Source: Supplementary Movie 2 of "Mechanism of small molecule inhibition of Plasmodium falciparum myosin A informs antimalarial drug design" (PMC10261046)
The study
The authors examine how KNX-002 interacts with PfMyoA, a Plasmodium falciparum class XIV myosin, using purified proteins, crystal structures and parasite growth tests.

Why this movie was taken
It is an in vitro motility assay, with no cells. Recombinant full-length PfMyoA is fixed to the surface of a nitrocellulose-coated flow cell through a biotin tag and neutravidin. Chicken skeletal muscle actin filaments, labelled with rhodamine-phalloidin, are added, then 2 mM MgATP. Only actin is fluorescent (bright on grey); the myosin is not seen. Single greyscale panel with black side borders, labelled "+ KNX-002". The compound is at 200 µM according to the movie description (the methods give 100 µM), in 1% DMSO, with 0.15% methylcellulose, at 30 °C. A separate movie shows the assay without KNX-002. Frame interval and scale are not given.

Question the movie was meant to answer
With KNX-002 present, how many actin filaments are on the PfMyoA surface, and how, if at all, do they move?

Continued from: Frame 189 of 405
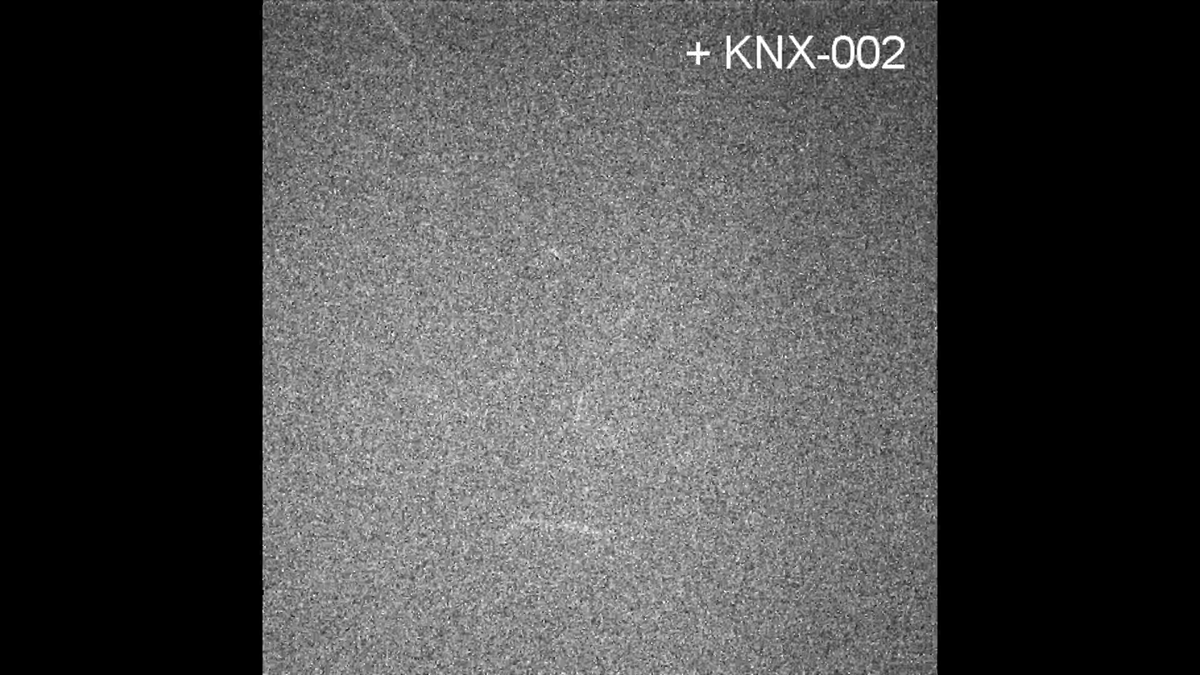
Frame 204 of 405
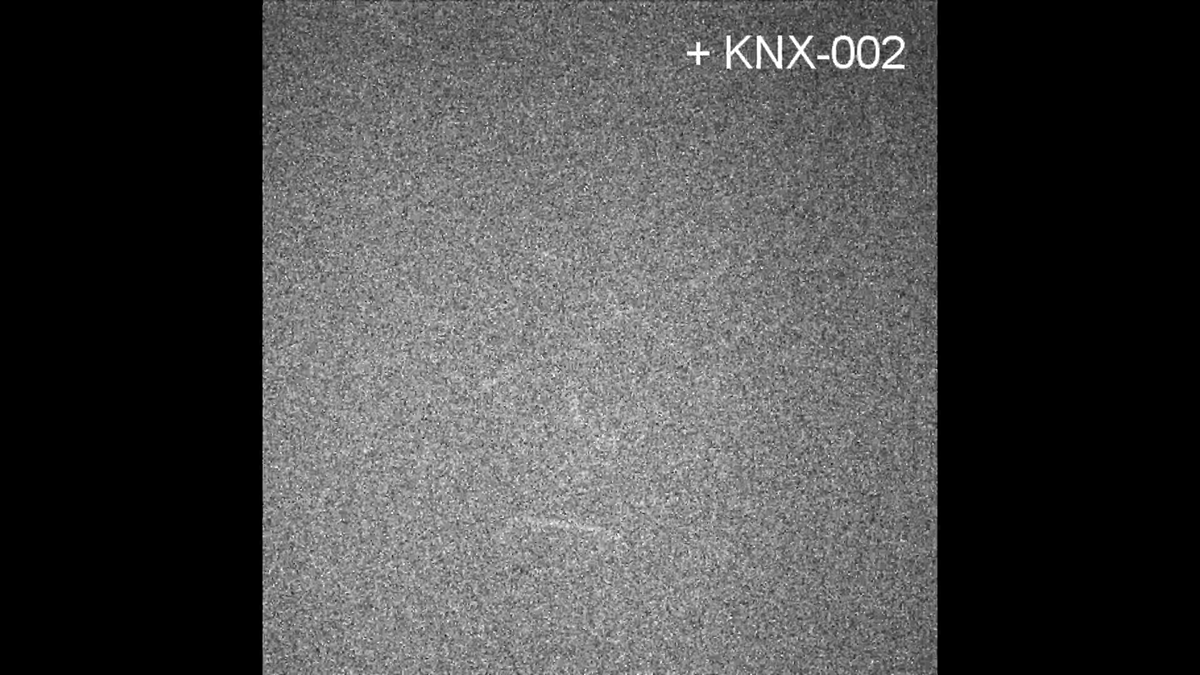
PfMyoA still does not move the long filament in any sustained way. Across the one new exposure, its body straightens slightly at its previous site. The hooked end is still just discernible, dim and open, so it was probably swinging or partly out of focus rather than gone. The opposite end now reaches slightly farther than before, by less than a tenth of the filament's length, which could be straightening, a part returning to focus or a small axial wander. A body held in place while both ends shift fits a few weak contacts better than heads pushing along its length.

The steep short filament above it turns into a faint, blurred streak leaning the other way, again suggesting a loose pivot; its middle has crept more than half its length from where it began, mostly along its axis. A weak oblique streak is discernible at the site of the neighbour noted as lost, which favours defocus over detachment. The compact short filament higher up fades to a smear, and the upper-edge one is barely discernible.

Only the long filament is now clear, with two or three faint ones. The low signal means these losses could reflect bleaching or defocus as well as release, and very slow sliding is still not excluded.

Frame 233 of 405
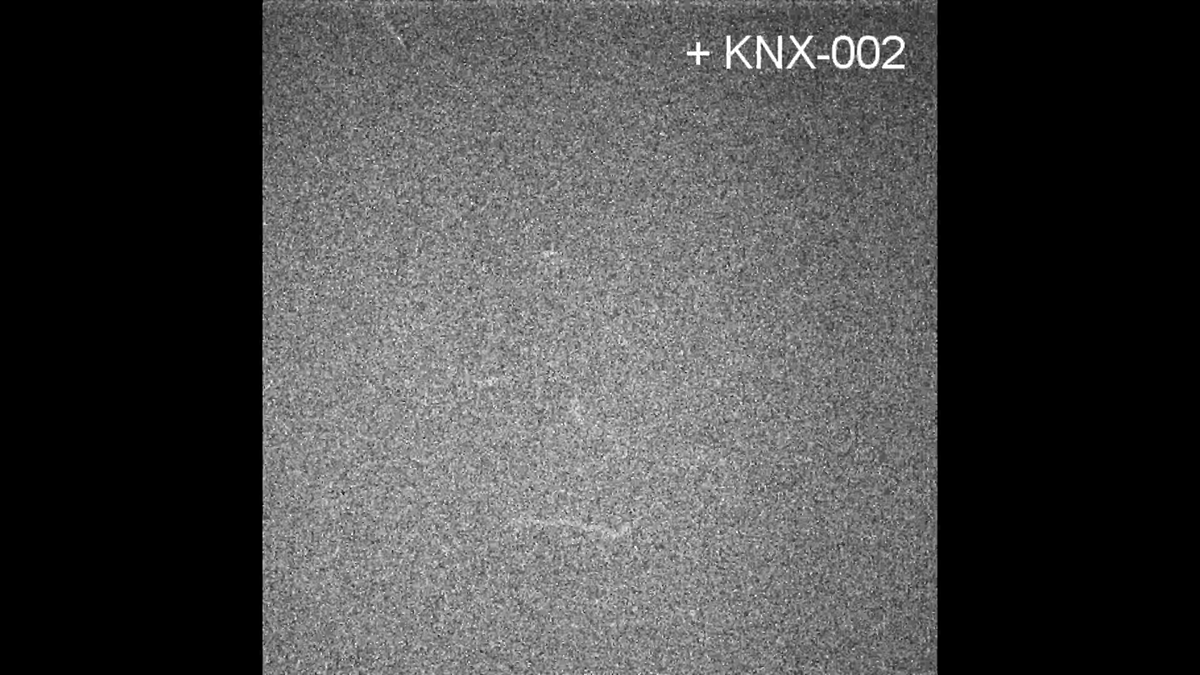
PfMyoA still holds the long actin filament near its site, and the one new exposure shows a change of free end: the end opposite the original hook now bends, turning up beyond a new kink, while the formerly hooked end is nearly lost from view. The body keeps its line. The upturned tip reaches farther along than that end did before, so the filament may have shifted a little along its axis, but opening of the old hook or a part returning to focus would look similar. Bends that form at either end suit a filament held by few contacts in its middle better than heads pushing along its length.

The neighbour reported lost at frame 189 is now a nearly level streak at its old site, so defocus or blur explains that loss better than detachment. The steep filament contracts to a compact streak in place, the one higher up sharpens from a smear, and the upper-edge filament is a thin line again. Bleaching alone cannot explain this recovery. About five filaments are discernible, all faint, and very slow sliding is still not excluded.

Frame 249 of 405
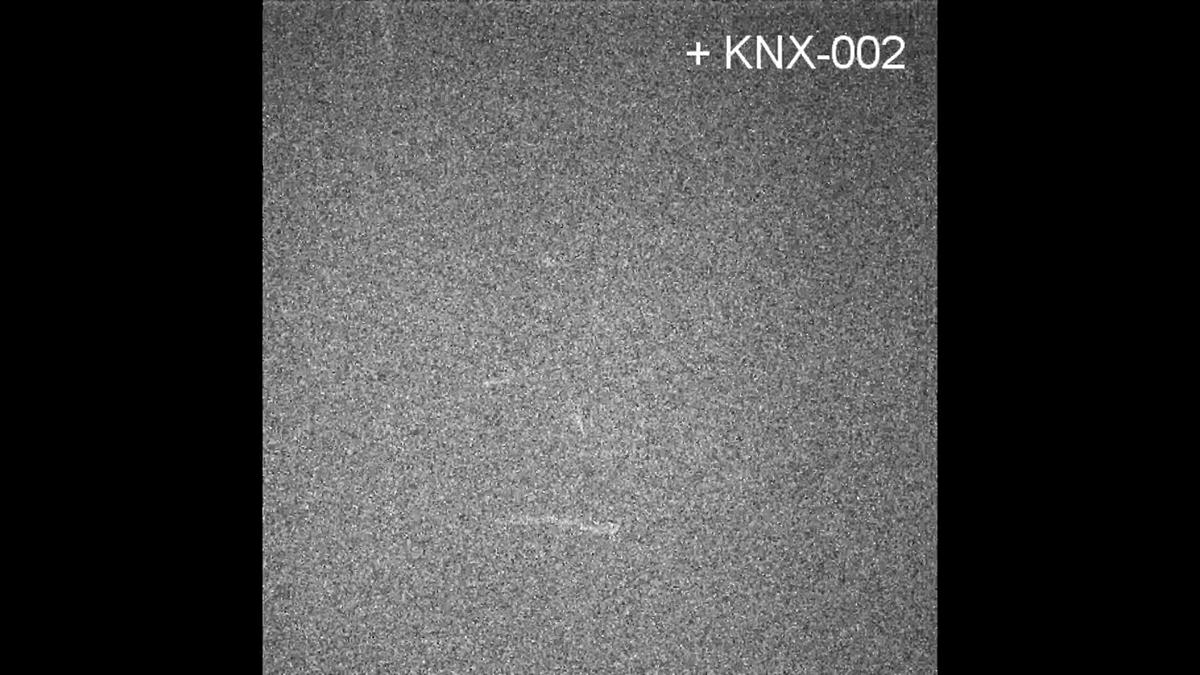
PfMyoA still leaves the same roughly five filaments pivoting and flexing, so actin remains loosely held but is not visibly propelled. Across two new exposures, the long filament's originally hooked end becomes faintly traceable again, now opened out almost in line with the body. At the opposite end the upturn tightens into a compact curl, drawing that tip back. The body keeps its line and does not follow either end along its path. This suits free segments folding and unfolding beyond a few contacts better than sliding.

The steep short filament blurs, then sharpens into a thin line. It has now crept in small steps about one filament length from its place at the start, mostly along its axis, whereas its neighbour tilts and blurs before returning to a nearly level line at its old site. This difference argues against drift of the whole field; diffusion along the axis, weak residual pushing or local flow could explain it. The filament higher up stretches into a streak and shrinks back to a faint spot. The upper-edge filament turns steeper and stays faint. No further loss is clear, and very slow sliding is still not excluded.

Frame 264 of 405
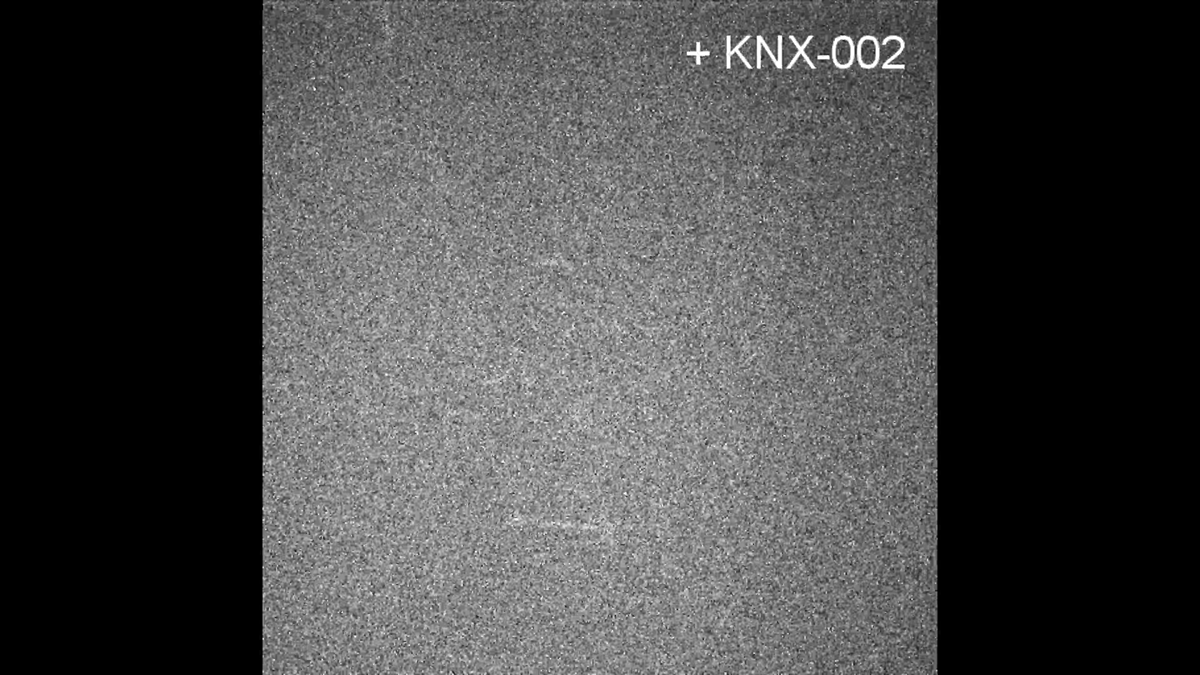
PfMyoA still fails to move the long actin filament: in the one new exposure its body straightens at the same site and its far end stays near its earlier position. The compact curl beyond the bend is no longer resolved, leaving at most a faint downturned end, so that segment has probably unfolded, swung or tilted out of focus. Its loss without a matching shift of the body again favours a free end fluctuating beyond a weak contact over sliding.

The steep short filament above it is no longer discernible, and its nearly level neighbour is reduced to a faint trace. Either could have released, but both faded and returned earlier, so blur or defocus in this dim field is at least as likely. Meanwhile the filament higher up stretches from a spot into a slightly arched streak at its site, consistent with tilting back toward the surface plane. About three or four filaments remain discernible, and very slow sliding is still not excluded.

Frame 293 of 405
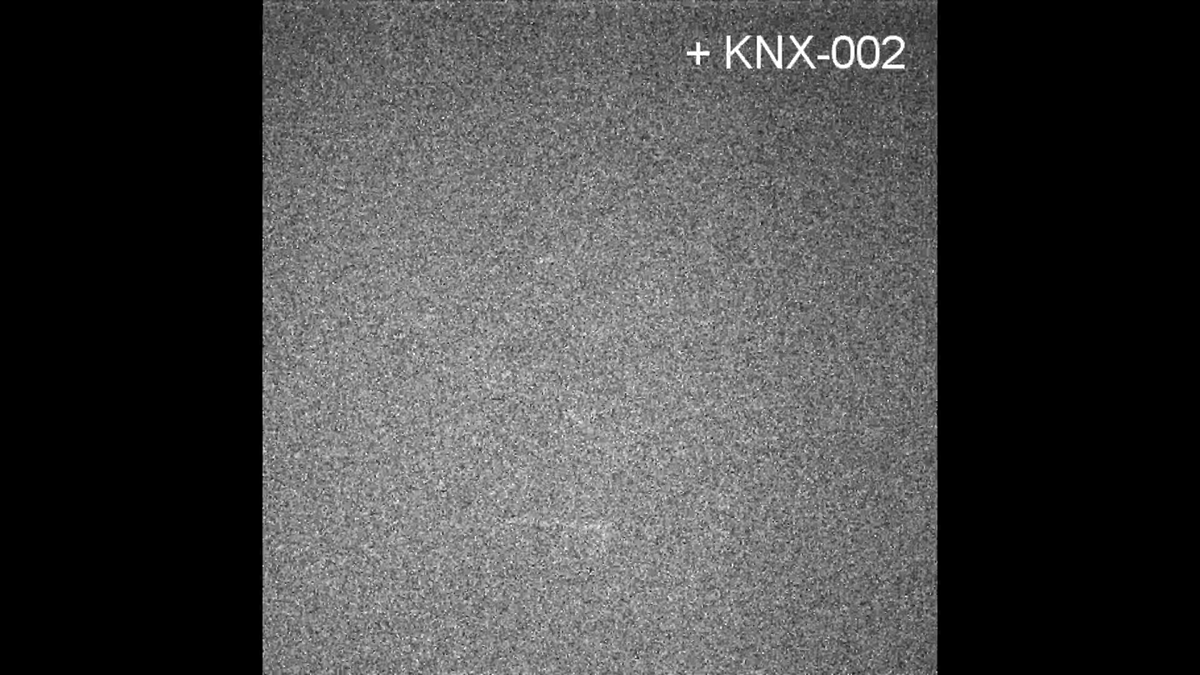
PfMyoA still holds the long actin filament at its site without sliding it: across the one new exposure its body stays on the same line, only fainter, and a dim downturned end remains just discernible beyond the bend. The filament has therefore not advanced along its axis, although a shift of a few pixels could now hide in the noise.

The short filament higher up shrinks from an arched streak back to a spot at the same place. This repeats its earlier reversal and fits tilting or folding about one weak contact. A faint, compact patch also emerges above the long filament, probably the steep filament reported undetectable at frame 264, which would favour defocus or blur over release. Its level neighbour and the upper-edge filament are no longer distinct.

About three filaments remain discernible. With the signal this low, probably in part from bleaching, the falling count no longer measures how well PfMyoA retains actin, and very slow sliding is still not excluded.

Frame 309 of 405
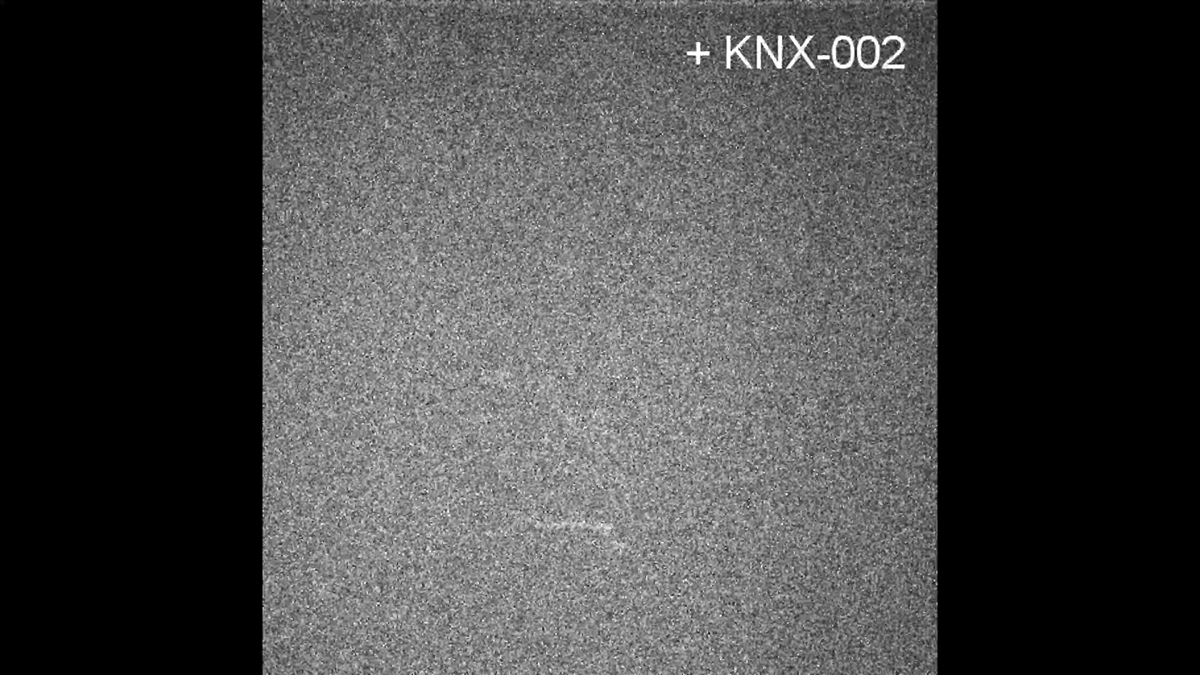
PfMyoA still shows no sustained propulsion of actin; over two new exposures the long filament keeps to its line while its free end swings. That end first shows as a distinct downward hook, then opens outward to a shallower angle as the stretch beside the bend sharpens. The bend lies slightly farther along and the far end looks shorter, which could be slight axial creep, but the far part is too faint to place and a shift this small matches earlier wandering. Part of the body probably settled into focus while the rest lifted or blurred.

The level neighbour, indistinct at frame 293, returns at its old site as a short tilted streak and then fades to a diffuse patch. The compact patch beside it, probably the steep filament, is briefly clearer and then lost. Their coming and going supports loose tethering with defocus over permanent release. By the end only the long filament is clear, so the count says little about retention, and very slow sliding is still not excluded.

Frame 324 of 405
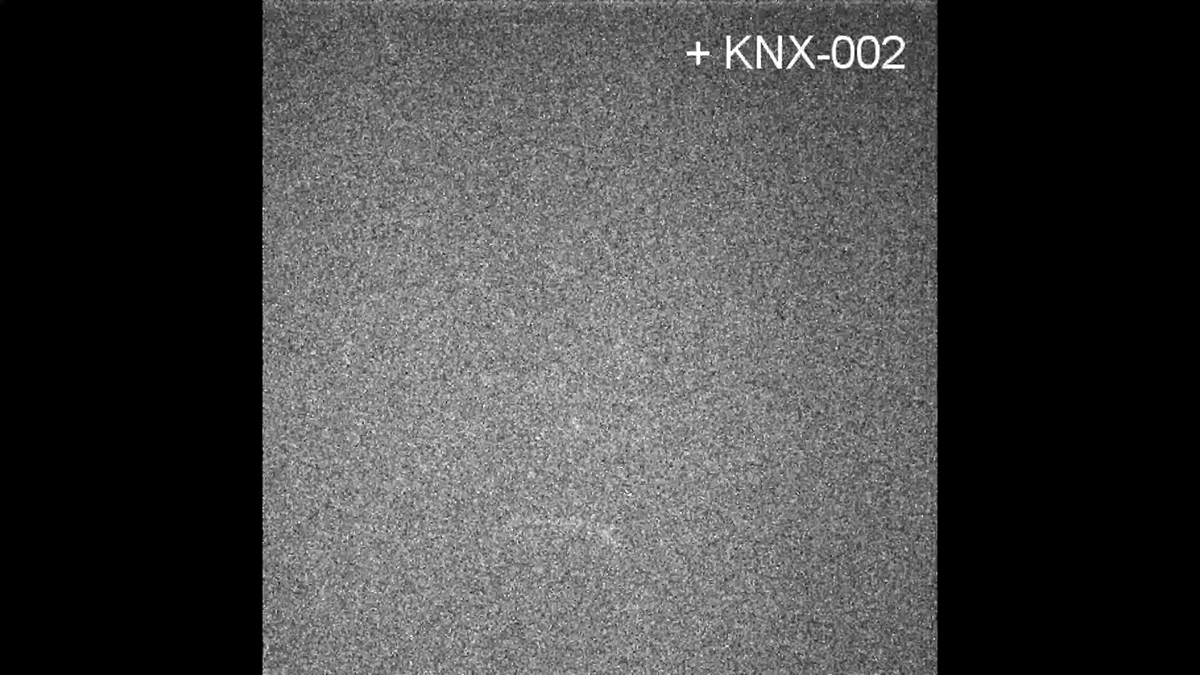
PfMyoA still does not propel the long actin filament: across the one new exposure its body stays at its site while the sharp bend relaxes into a gentle downward curve. The turn now begins slightly nearer the far end, and a faint trace of the body extends back in that direction. This weakens the possible axial creep noted at frame 309, because the small shift has reversed instead of continuing, as expected for a flexible filament fluctuating about weak contacts. The filament is also much fainter overall, so blur, defocus or bleaching could affect where its bend and ends appear to lie.

The level neighbour's diffuse patch is now hardly distinguishable from the noise. A faint, compact spot appears instead where the steep filament was last seen, so that filament has probably tilted or returned toward focus after its disappearance, though the spot is weak. No other filament is clearly resolved. The count therefore cannot measure retention, and very slow sliding is still not excluded.

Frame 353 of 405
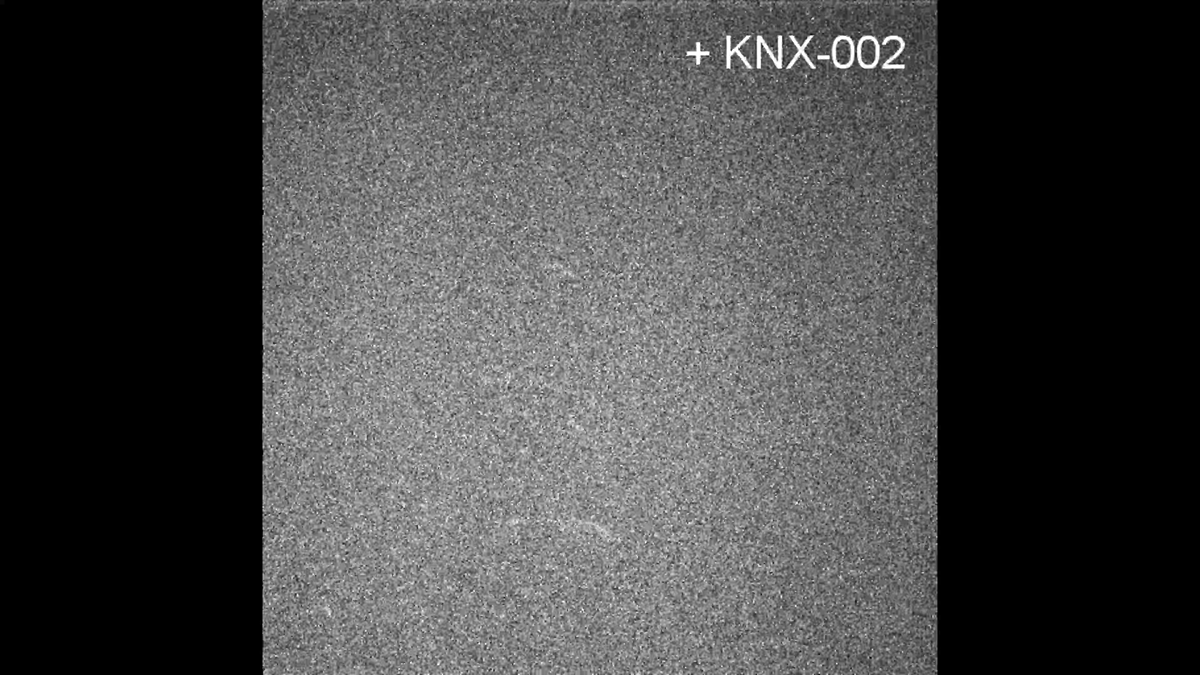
PfMyoA still holds the long actin filament without carrying it along. In the one new exposure, the filament sharpens into a shallow arch at the same site, its bent end still curving downward and its far end again faintly traceable. With both ends close to their earlier positions, the creep suspected at frame 309 gains no support; the body has probably settled back into the focal plane while flexing about weak contacts.

A short filament higher up becomes discernible again as a small tilted streak, while the compact spot between it and the long filament is barely above the noise. A small, curved spot also appears far to one side, below the long filament. It cannot be the lowest filament returning, because that one lay well away on the opposite side. It is probably actin newly arriving from solution, or the actin seen as a faint haze on this side in the early exposures.

Actin that reappears so late shows that earlier fading was not all bleaching or permanent release. About three filaments are discernible, and very slow sliding is still not excluded.

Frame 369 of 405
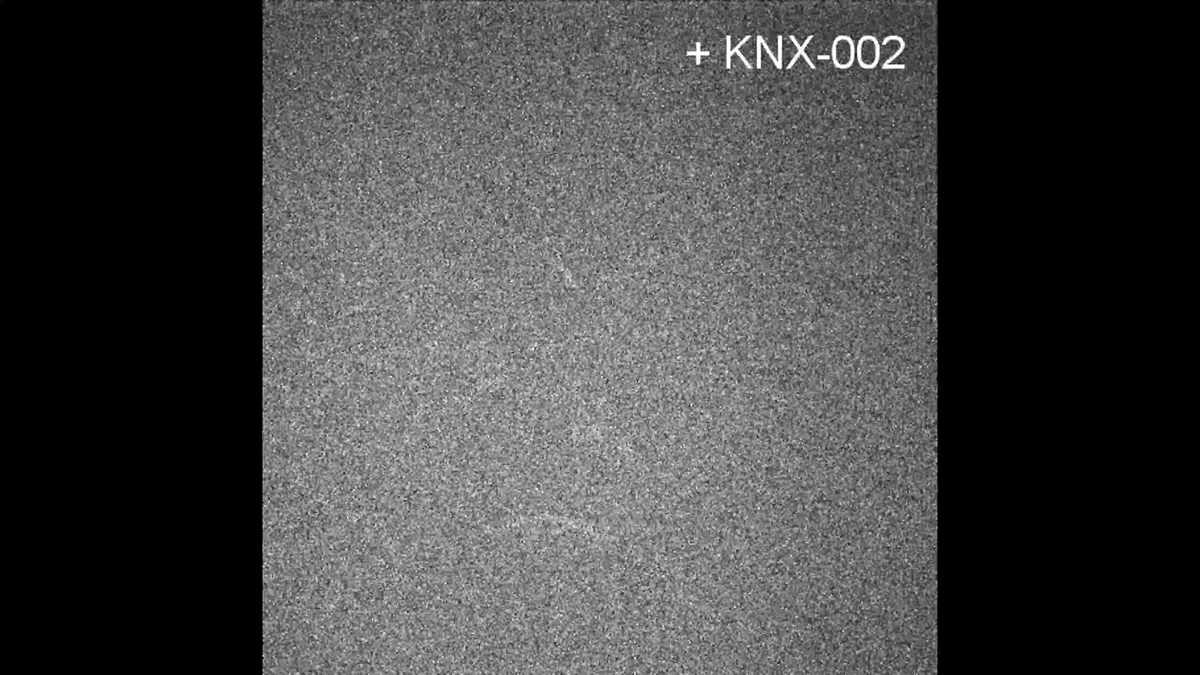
PfMyoA still does not propel the actin; over two new exposures the filaments flex, turn and drop out of clear view near their recent sites. The long filament first arches, its far end dipping; then its middle stays bowed and only this stretch is clear, with the ends too faint to place well. Its body stays on the same path and neither end visibly advances, so bending about weak contacts again fits better than pushing.

The barely visible spot above it extends into a thin, steep, curved line, then gives way to a diffuse patch slightly to one side. The line was therefore probably the steep filament, still loosely held, rather than noise; the patch could be the same filament swinging, or the one that blurred away near here by frame 53. The filament higher up blurs, then sharpens at a steeper angle, as expected for swivelling about roughly one contact.

The newly seen spot to the far side broadens in place and is then lost. That suits a brief visit to the focal layer, though defocus could equally hide it. Two or three filaments remain discernible, all faint, and very slow sliding is still not excluded.

